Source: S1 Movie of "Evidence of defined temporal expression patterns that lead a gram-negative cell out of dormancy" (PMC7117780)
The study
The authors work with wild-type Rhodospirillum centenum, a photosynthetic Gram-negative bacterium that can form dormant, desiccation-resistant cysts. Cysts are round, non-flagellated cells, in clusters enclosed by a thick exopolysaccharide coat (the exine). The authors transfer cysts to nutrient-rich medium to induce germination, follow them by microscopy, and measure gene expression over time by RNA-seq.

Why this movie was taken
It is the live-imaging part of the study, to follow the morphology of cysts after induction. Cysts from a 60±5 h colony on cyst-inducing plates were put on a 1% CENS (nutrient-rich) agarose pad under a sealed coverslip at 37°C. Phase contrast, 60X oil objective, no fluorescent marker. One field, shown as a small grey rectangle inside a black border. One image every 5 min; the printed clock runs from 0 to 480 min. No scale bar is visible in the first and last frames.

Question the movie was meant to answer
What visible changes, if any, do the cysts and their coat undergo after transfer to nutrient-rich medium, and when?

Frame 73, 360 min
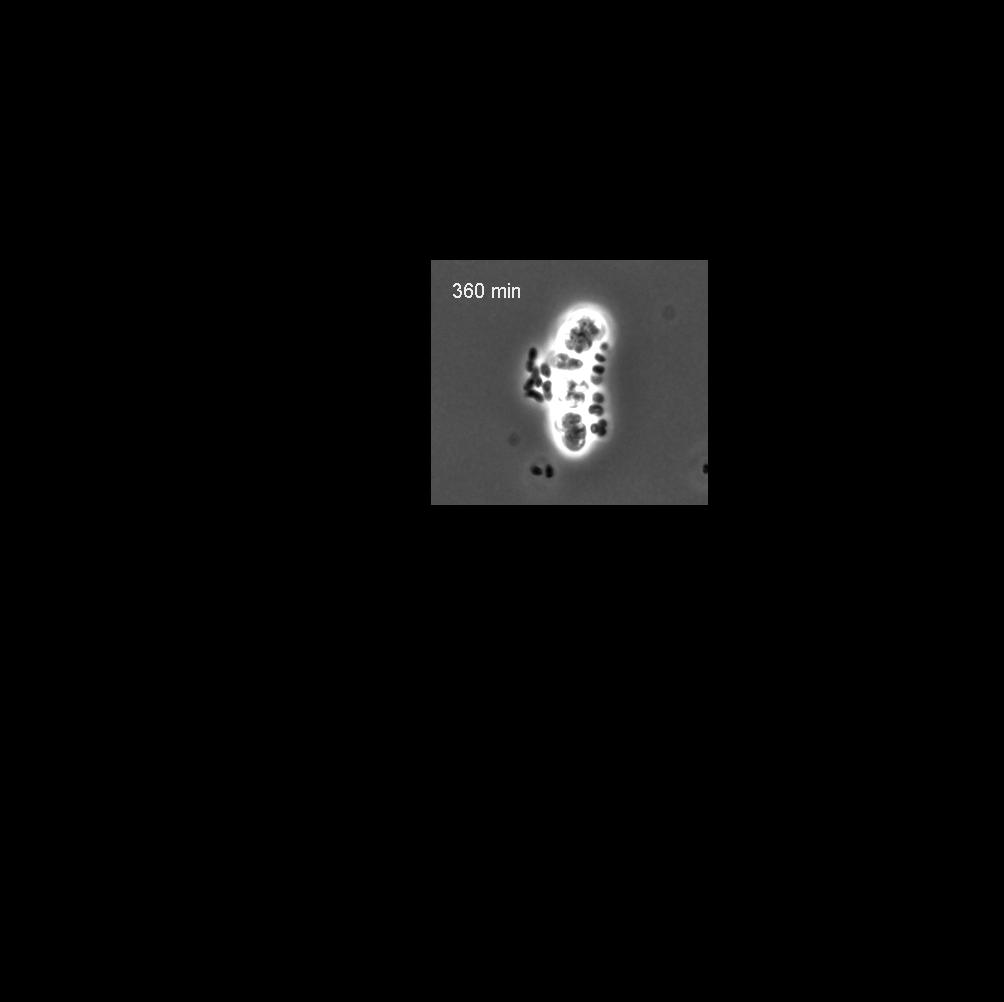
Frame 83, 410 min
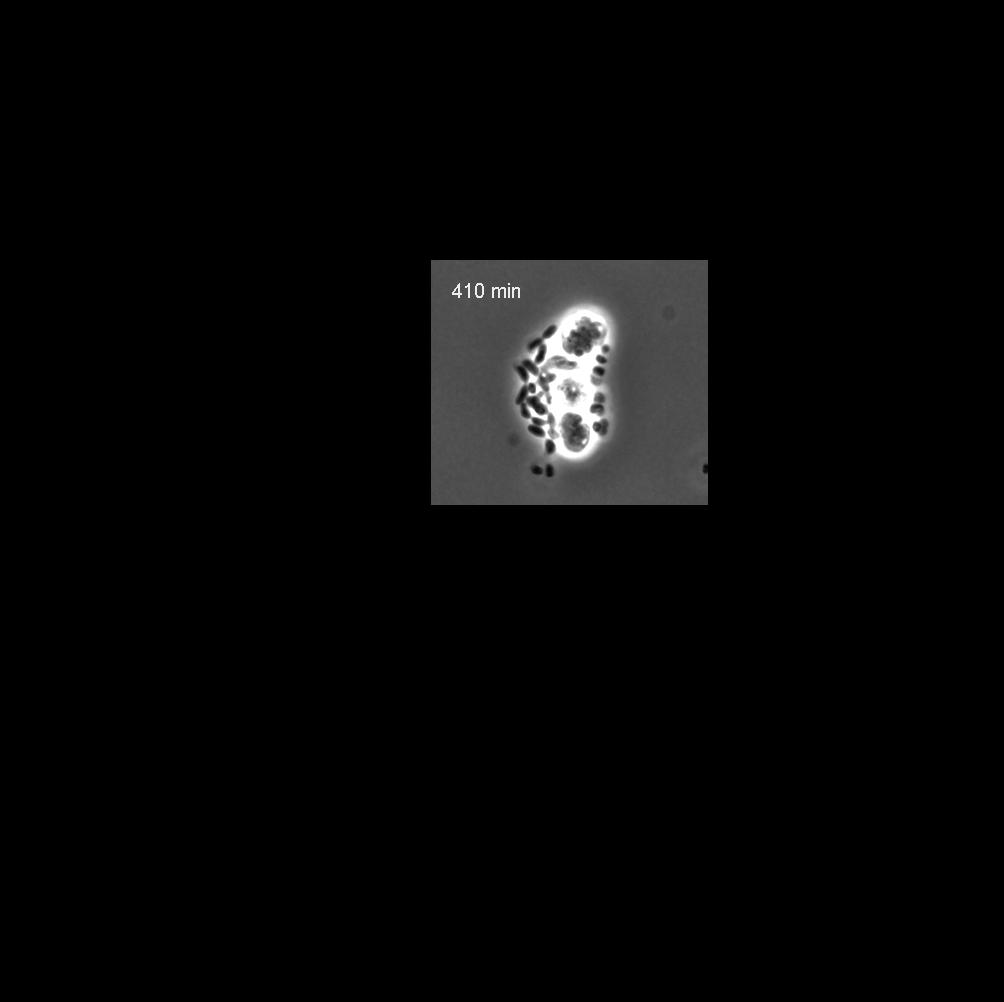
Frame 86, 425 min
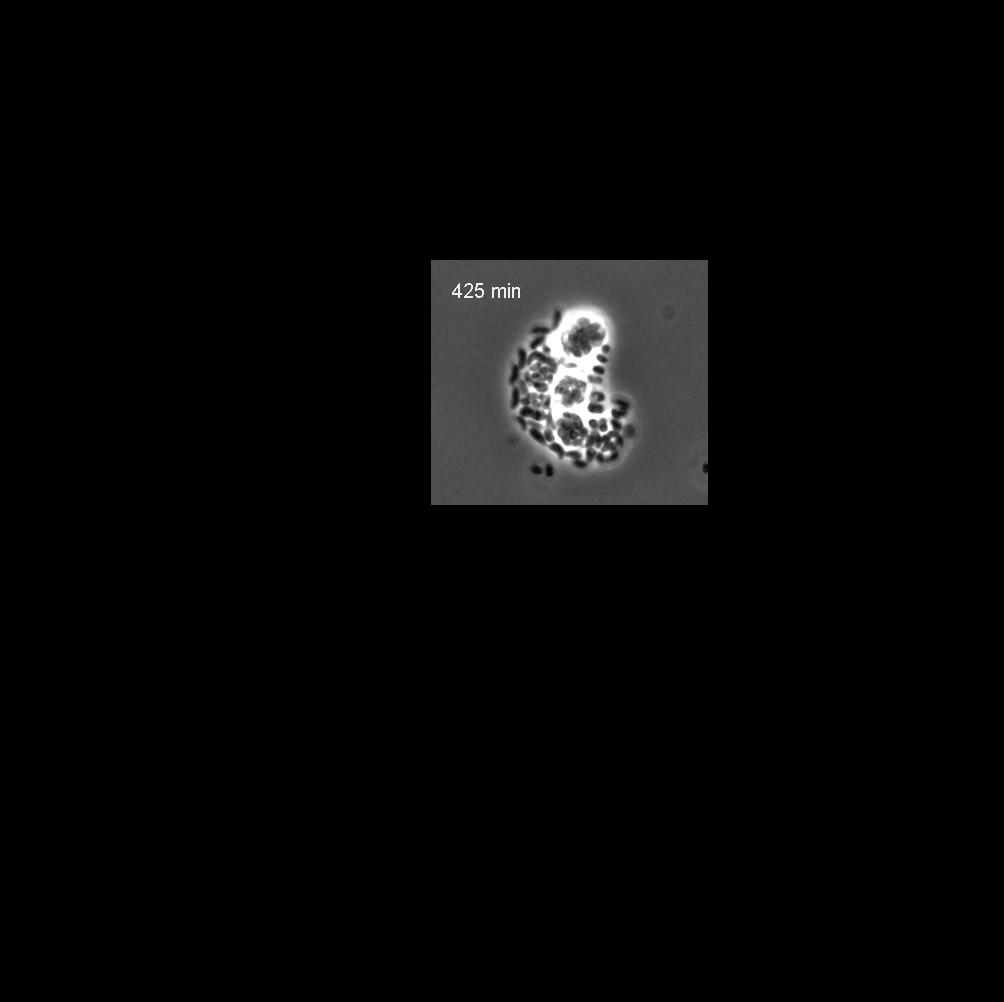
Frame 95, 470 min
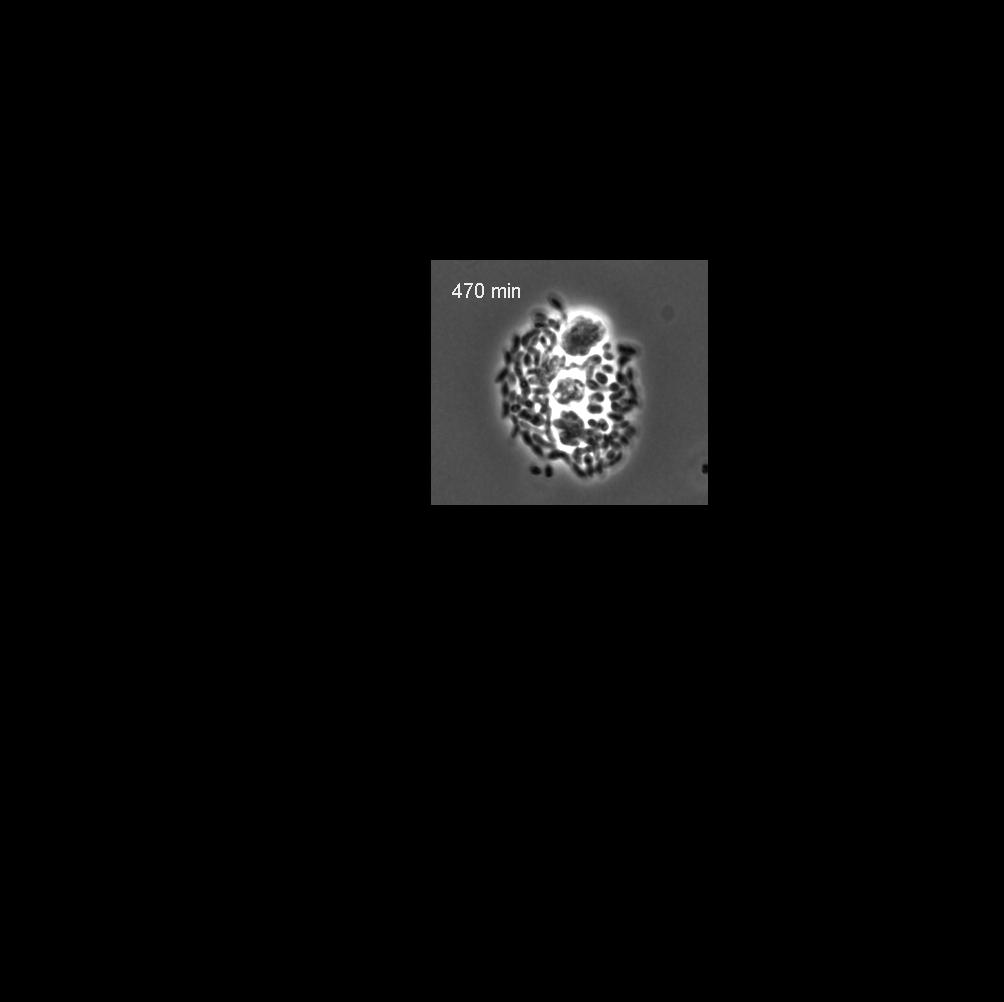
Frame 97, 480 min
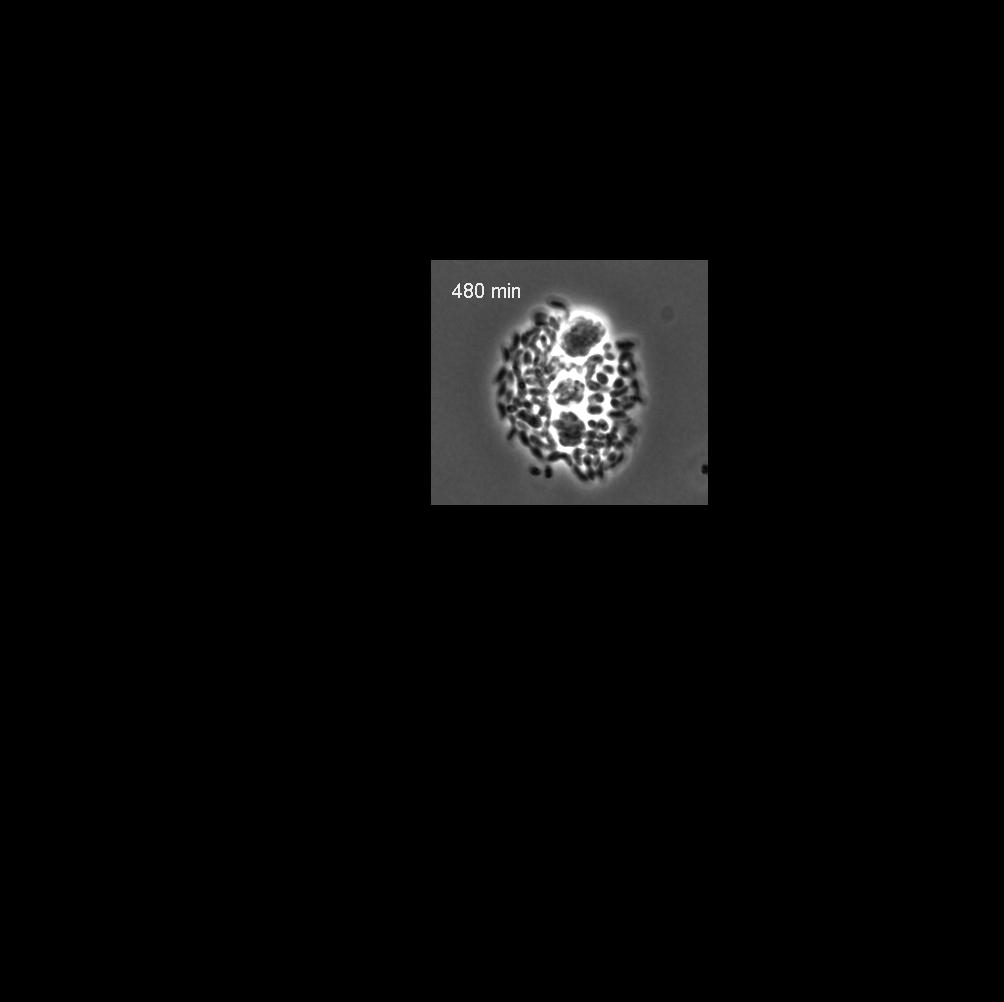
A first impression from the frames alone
More free rods gather round the cluster than its visible packets lose, and the first is there before any visible breach. Seen: one constricted rod lies outside the uppermost group at 355 min, while every compartment still looks closed. Rods beside the broken flank rise from about eight to thirteen between 385 and 390 min. About fifteen appear beside the lowest group between 410 and 425 min while its outline hardly shrinks, and about six more appear outside the small cysts between 430 and 435 min. Five- to fifteen-minute steps are too short for division to supply these numbers. Inference: either large hidden layers empty from above or below, or motile cells that germinated elsewhere arrive and are retained. If they arrive, the cluster is acting as a trap, an attractant or a refuge, and its crowd is not only its own progeny.

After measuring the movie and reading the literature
Cell crowd probably comes from inside the cluster
In one filmed cluster of waking bacterial cysts, free cells appeared in six bursts too fast for growth; two bursts clearly coincide with a compartment emptying, so release from inside is the likelier source, though a few cells arriving from elsewhere cannot be ruled out.

The origin of the rods is not tested by this movie: one cluster, one focal plane, one image every five minutes, no label. What can be said is which source is likelier.

A cluster of Rhodospirillum centenum cysts swells for almost six hours and is then surrounded by rods. The first reader noted jumps in number that seemed larger than the packets' losses. The jumps are real: six bursts add 471-1353 px of footprint each, above every other step from 365 to 445 min. Steps between bursts are not all quiet, reaching 0.25 in log units soon after the first, but the quietest show only 3-4% growth. Division outside the coat does not explain the bursts.

The mismatch is not established, because the packets are thick, bright and partly saturated. A clear source disappears in 2 of 6 bursts: the left lobe at 360 min and the pair compartment at 420, when a rosette of cells appears just outside it. Two more show partial loss. Two, at 390 and 425, show none; at 425 the central packet instead looks larger while near-saturated area falls by a quarter. Inside the old coat outline, brightness falls in 5 of 6 bursts and in none of 13 other steps, but it rises slightly at 360, and overlying rods contribute.

Two further tests did not help. Outward shifts of the left rim occur at 390 and 420, but also at 365 and 430 without a counted burst. New dark pixels lie mostly inside the earlier footprint in bursts and other steps alike.

The lone rod at 355 min is real. The outline then looks closed, yet the neighbouring lobe was already changing faster than before. An early exit there is simple but unseen.

No isolated rod was found in frames 1-90, though all 270 pasted test cells were recovered. Brief visits between frames would still be missed. Strangers could exist: an unenriched colony contained 37.9% vegetative cells, though the paper says enriched cysts were made for each germination study, and polar flagellar genes mostly rise late.

The source paper already reports division inside the coat and emergence of motile cells, typically in pairs; Fig 2 shows this crowd, and Fig 1D shows cysts as packed multi-cell clusters. PMC8092318 reports the same six-hour germination. I put local release from inside at about 80% and a contribution from arrivals at about 10%. What remains new is narrow: in this one cluster rods appear in batches larger than a pair.

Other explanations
1. Motile cells arriving and held, as some part of the crowd (about 10%). For: the paper calls emerged cells motile; polar flagellar genes mostly rise by 6-8 h (S15 Fig); an unenriched wrinkled colony held 37.9% vegetative cells (S1 Fig B), and the Microscopy paragraph does not itself say the filmed cysts were enriched, although the preceding sentence says enriched cysts were made fresh for each germination study; 2 of 6 bursts lack a visible source. Against: 0 isolated rods in 90 frames, weak because a swimmer crosses quickly between 5-min frames; 2 clear source losses.
2. Division outside. Fits the quietest steps (3-4%), not the six bursts.
3. Sliding of released cells around the coat. Likely minor: the rod of 355 is no longer at its place at 360. Could explain part of 435, not the total increase.
4. Cells entering focus from above or below. Not excluded and compatible with local release; a defocused disc appears by the lower flank at 420.
5. Drift, focus or splice artefact. Rejected: changes are local and the static pair stays.

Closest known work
Nearest: PMC7117780, the source (opened). Same: division inside, then emergence of more than one motile cell. Differs: says pairs and gives no burst sizes. Left as new: batches larger than a pair in this one cluster, of untested origin.
PMC8092318 (opened by keyword). Same: wild-type R. centenum cysts on CENS agarose germinate over 6 h, with cyst-biofilm disintegration. Differs: no rod counts or arrival test in the passages read; its movies were not available here.
Azotobacter vinelandii, known here only through the source introduction (original papers not opened): division just before exine rupture.
Other search hits were not opened; no closer title or abstract was seen.

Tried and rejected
First isolated-object detector merged the static pair with the cluster after about 240 min; repeated with masks. In frames 1-90 it found only one faint fixed disc (79 frames) and no rod, with 270/270 pasted cells recovered; frames 91-97 were listed only in a check, where drift tracking had failed. Pasted cells were kept over 22 px from the cluster and away from the clock and static pair, so swimmers near the coat are not covered.
Compartment dark area as a volume measure: rejected, since the lowest box rises 814 to 1042 px as rods enter it.
Position of new dark pixels as a test of inside against outside origin: came out uninformative.
Rim displacement as a burst-specific test: not specific (365 and 430 min).
Spot count outside the old outline: too low because rods overlap the outline.

